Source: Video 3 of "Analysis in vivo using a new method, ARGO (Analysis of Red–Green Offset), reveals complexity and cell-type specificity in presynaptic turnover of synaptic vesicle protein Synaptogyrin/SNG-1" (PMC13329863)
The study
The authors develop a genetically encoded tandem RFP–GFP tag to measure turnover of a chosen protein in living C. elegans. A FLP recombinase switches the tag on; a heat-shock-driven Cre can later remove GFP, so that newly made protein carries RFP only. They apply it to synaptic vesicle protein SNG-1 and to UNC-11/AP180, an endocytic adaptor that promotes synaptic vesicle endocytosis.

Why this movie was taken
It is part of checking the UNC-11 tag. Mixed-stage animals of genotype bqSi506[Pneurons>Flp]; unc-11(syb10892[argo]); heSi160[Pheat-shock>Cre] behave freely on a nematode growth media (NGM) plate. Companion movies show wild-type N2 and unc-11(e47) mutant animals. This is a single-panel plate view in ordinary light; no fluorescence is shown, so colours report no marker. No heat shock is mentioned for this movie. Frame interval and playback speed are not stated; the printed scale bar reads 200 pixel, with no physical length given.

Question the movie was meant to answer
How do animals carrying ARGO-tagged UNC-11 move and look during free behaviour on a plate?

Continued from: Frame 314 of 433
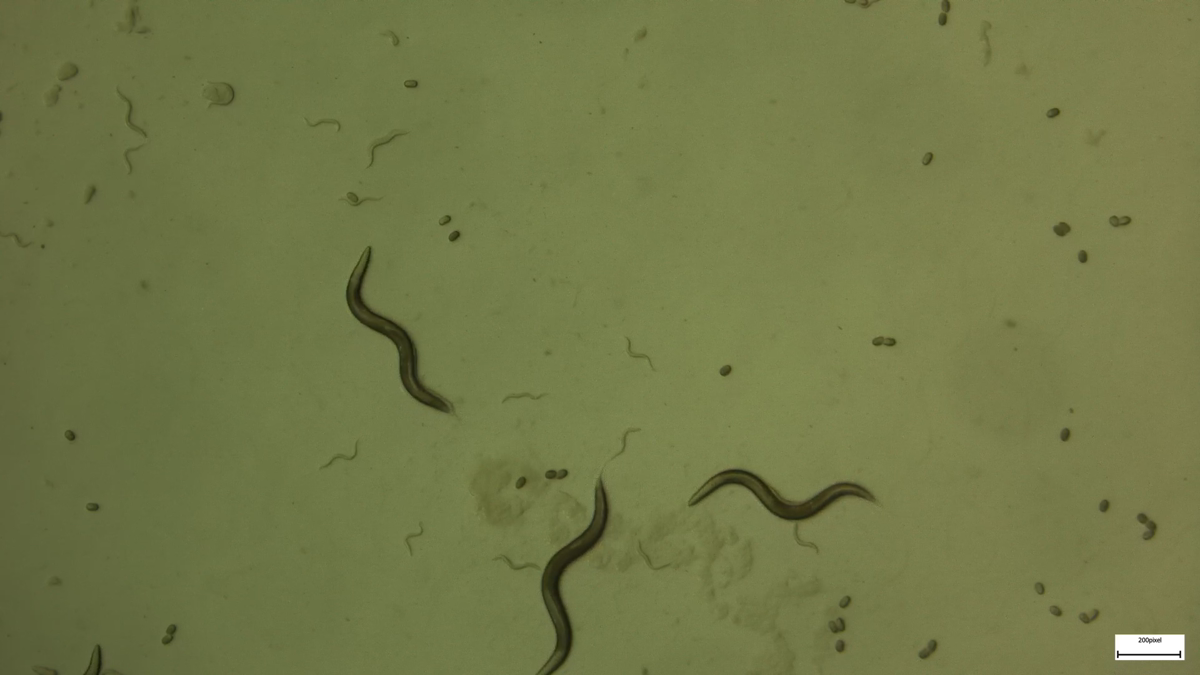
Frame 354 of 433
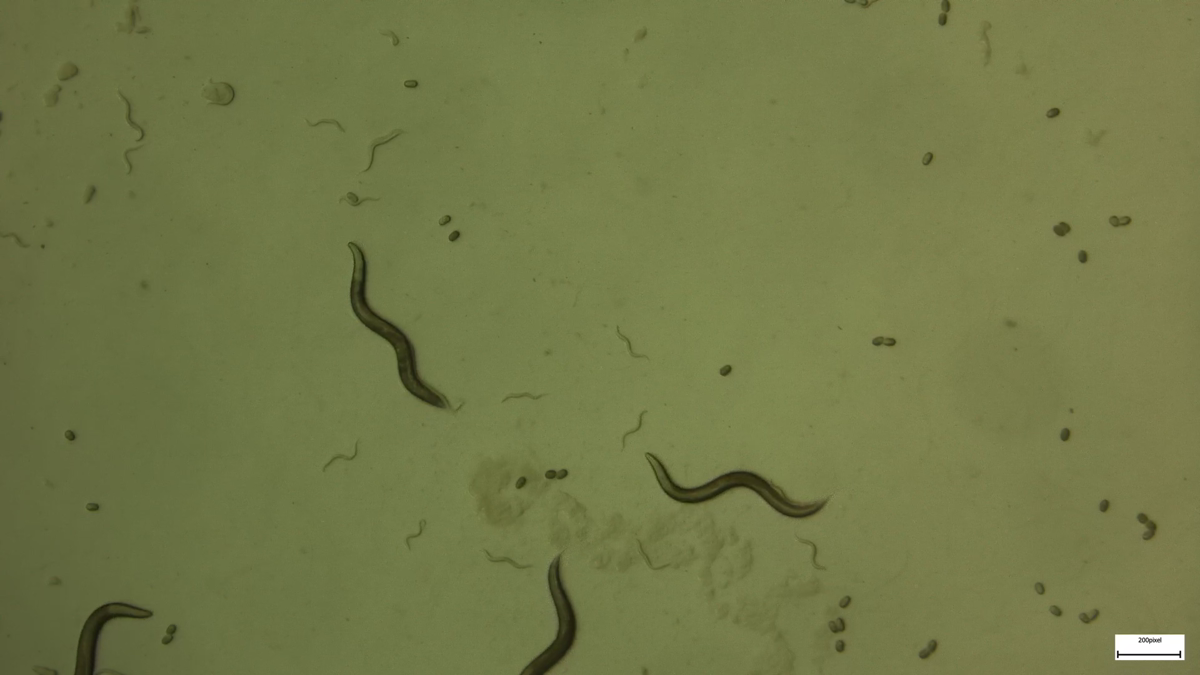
The motor circuit of a fourth large worm now brings its head in first, settling the direction left open earlier. Its blunt tip sways slightly from side to side as it advances, then from mid-interval the front of the body folds into a bend of roughly a right angle. Dorsoventral neck muscles are probably contracting strongly on one side, for a wide head swing or the start of a turn; uncoordination is not implied by one deep bend.

The egg-side adult swings its head into the opposite curve and gains about a quarter of its length. Its older crest stays nearly fixed on the agar and passes tailward. One of the two larvae it had been crossing comes free, while the other still lies along its flank. The departing adult's tail retraces the body's path, advancing about two fifths of a length.

The remaining adult, with a small larva at its tail, stops travelling for most of the interval while its head still swings slowly over. It had been crawling slowly but steadily, so this is its first full pause, and it does not slip backward. A behavioural state is again the likelier cause, though a mild synaptic defect is not excluded. The larvae shift only slightly.

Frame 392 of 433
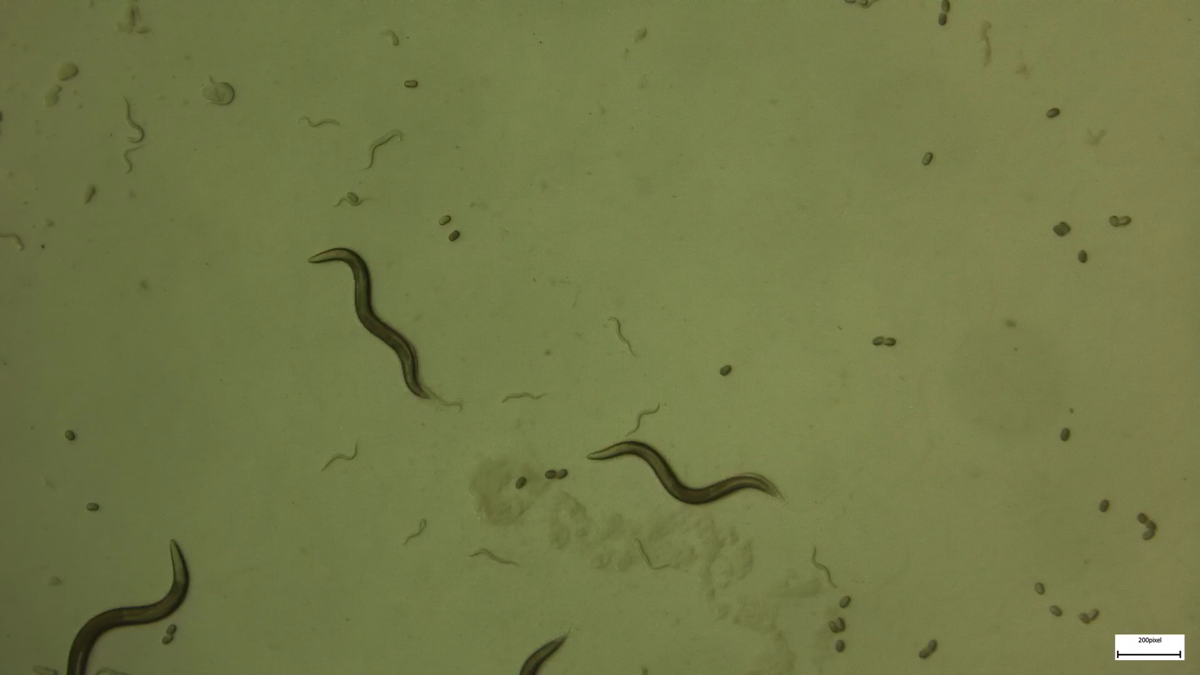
The fourth worm's motor circuit turns its deep bend into an ordinary forward wave, so the right-angle fold was a wide head swing and not the start of a coil or sharp turn. The head first runs on in the same direction, then curls steadily to the opposite side, while the earlier bend stays close to where it formed and the body slides through it. Opposing neck muscles are probably taking over in alternation.

The egg-side adult gains about a quarter of its length. Its nose meets or passes very close to a larva near mid-interval, but it bends over and away without backing. The older curves stay nearly fixed and pass tailward.

The adult that had almost stopped holds still at first, then swings its head over and draws its tail forward by about an eighth of its length, exposing more of the larva there. This recovery supports a pause over motor failure in neurons carrying tagged UNC-11. The departing adult keeps crawling out tail last; larvae mainly flex.

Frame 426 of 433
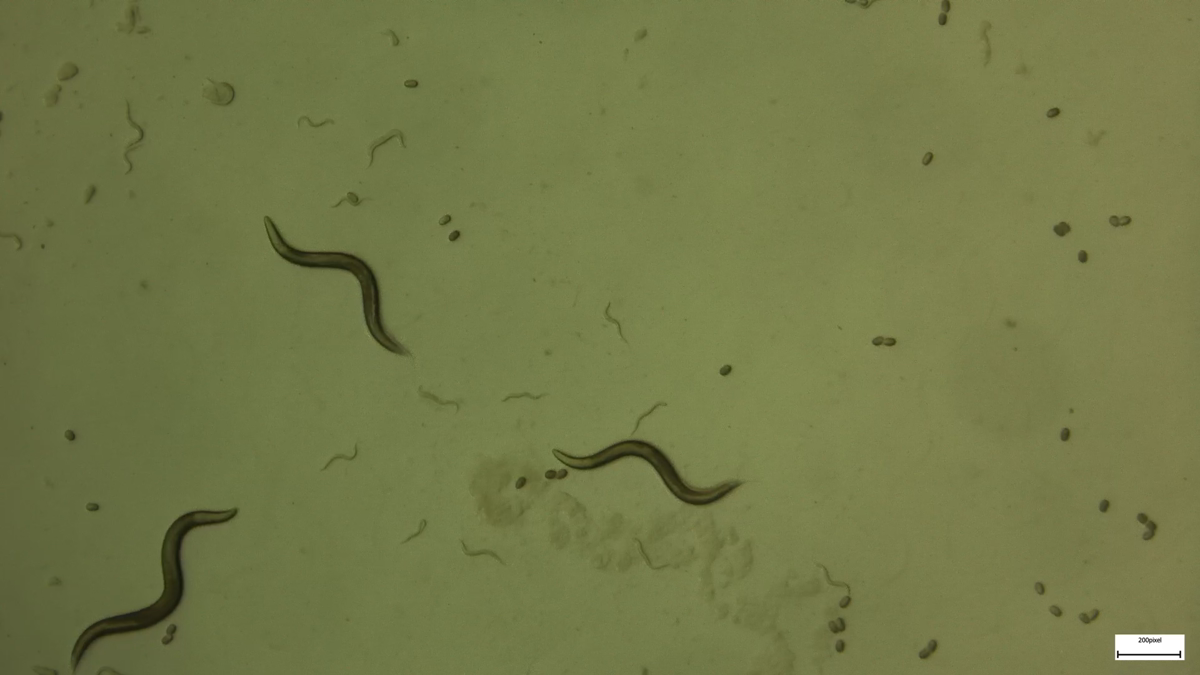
The egg-side adult's forward crawling winds down after its nose reaches a pair of eggs. It advances at its usual pace until about mid-interval, then its head bends up and away from the first egg; the tail draws in a little further and travel falls almost to nothing, with no backing. It gains about a fifth of its length before halting. In other work nose touch can halt or reverse crawling, so the egg may have triggered this, but a spontaneous pause fits as well.

The fourth worm's motor circuit completes another head swing from one side to the other, and by the end only the tip starts to turn back. The bend behind it stays almost fixed on the agar as the body slides through, bringing nearly the whole animal into view with even, alternating curves. Its early deep fold was therefore one large bend within a normal crawling rhythm.

The adult that had been pausing picks up pace early and holds it as its head rises into the opposite bend. It gains over a quarter of its length, at least as fast as at any earlier time, and leaves the larva behind its tail. Such full recovery makes failing transmission a poor explanation for its pause. The departing adult leaves the view. No adult coils. Subtle defects would need matched measurements against N2 and unc-11(e47). Larvae mostly flex locally.

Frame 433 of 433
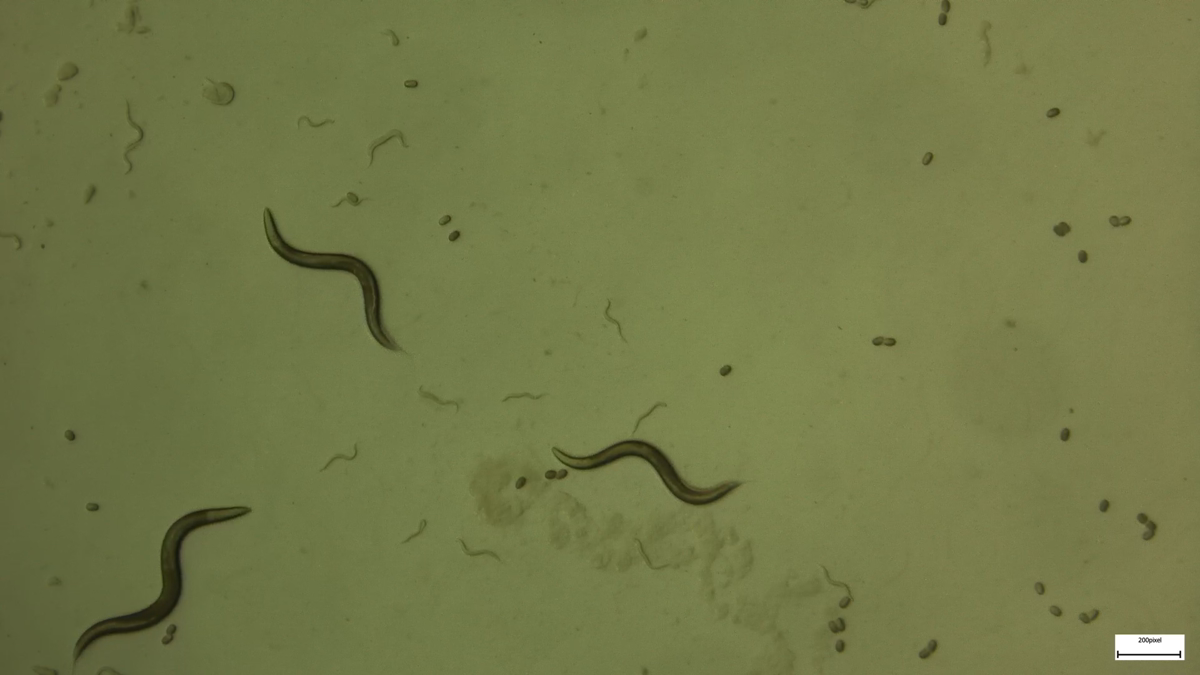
The motor circuits of two adults continue forward crawling through this short closing interval, while the egg-side adult stays halted. The fourth worm's head tip, which had been turned up, levels out as the neck extends, probably because activity is passing between opposing head muscles. Its head and tail each gain only about a twentieth of the body length. The adult that had been pausing gains a similar distance, its head running on in its new bend while its tail draws in behind, so its recovery lasts.

The egg-side adult keeps its full wave posture, with its head arched over the eggs where its crawling had wound down. It neither backs away nor collapses its bends, so a pause after touching the eggs, or a spontaneous one, is likelier than motor failure.

Larvae stay almost in place. Across the movie, adults with tagged UNC-11 produce coordinated waves, pause and restart, arguing against severe uncoordination. This supports a largely functional tag, but cannot exclude mild slowing without timed comparison with N2 and unc-11(e47).

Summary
Crawling in *C. elegans* depends on motor neurons that contract muscle on one side of the body while the other side relaxes, sending bends from head to tail. Sustained output needs synaptic vesicles to be recycled, a process UNC-11/AP180 assists. No frame interval is given, so times are frame numbers. At frame 1, two adults hold smooth alternating bends among small larvae and eggs. A third adult enters by frame 33. The upper adult slips back by about 2% of its length near frame 40, halts, and resumes near 73. From 107 to 314, the three adults launch repeated forward half-cycles at different speeds, their bends staying almost fixed on the agar as the body slides through. Several cross or contact larvae without visible backing; one pushes between two overlapping larvae (about 212). A fourth worm enters, makes a deep bend by 354, then continues its normal wave. One adult halts from about 325 to 366 and then recovers fully. The egg-side adult reaches a pair of eggs near 408 and winds down to a halt that lasts to 433. Larvae mostly flex locally.

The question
This movie largely answers the question for adults. Adults with ARGO-tagged UNC-11 look well filled and crawl forward with coordinated, alternating bends. Frames 107, 232 and 433 show these postures, while frames 107–232 and 354–433 show sustained progress. Adults pause and restart, and none coils, kinks persistently or makes a full reversal. The companion movies support this: averaged over their longest tracked stretches, these adults cover about 0.4–0.7% of a body length per frame and two N2 adults about 0.6–0.8%, whereas an *unc-11(e47)* animal stays coiled for much of its movie and hardly travels. This compares speeds only if all movies share one frame rate. It argues against severe uncoordination and is consistent with largely functional tagged UNC-11. In other work, a C-terminal GFP knock-in of UNC-11 also thrashed like wild type (PMC8082290). Mild slowing is not excluded: only four adults appear and speed cannot be calibrated. The larvae move too little to judge. Nothing here shows the tag's expression or vesicle recycling directly.

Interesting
First, adults repeatedly cross or touch larvae without visible reversal (frames 135, 232, 273), yet one halts after its nose reaches eggs (408–433). Thin larvae may be weak touch stimuli, or touch responses may be reduced. An N2 adult in the companion movie also runs over larvae without visible backing, so I favour the first with moderate confidence. The halt at the eggs is a single case and may be chance. Eyelash nose-touch tests in tagged, N2 and *unc-11(e47)* animals would separate them.

Second, most larvae flex with little travel while adults cross large parts of the view. Small larvae may simply cover less ground, or may be feeding or quiescent; a stage-dependent synaptic weakness is also possible. Most small larvae on the N2 plate also stay local, which makes a tag effect less likely. Staged larvae of all three genotypes could be tracked, with speed scaled to body length.

Third, adults alternate between halting and crawling without a change in wave form (frames 36–73, 325–392). This probably reflects behavioural state, with moderate confidence: one paused adult later crawled at least as fast as before, and an N2 adult also slows to about a third of its pace. Transmission fatigue is less likely. Long timed recordings on and off food, plus aldicarb sensitivity assays, would test both ideas.

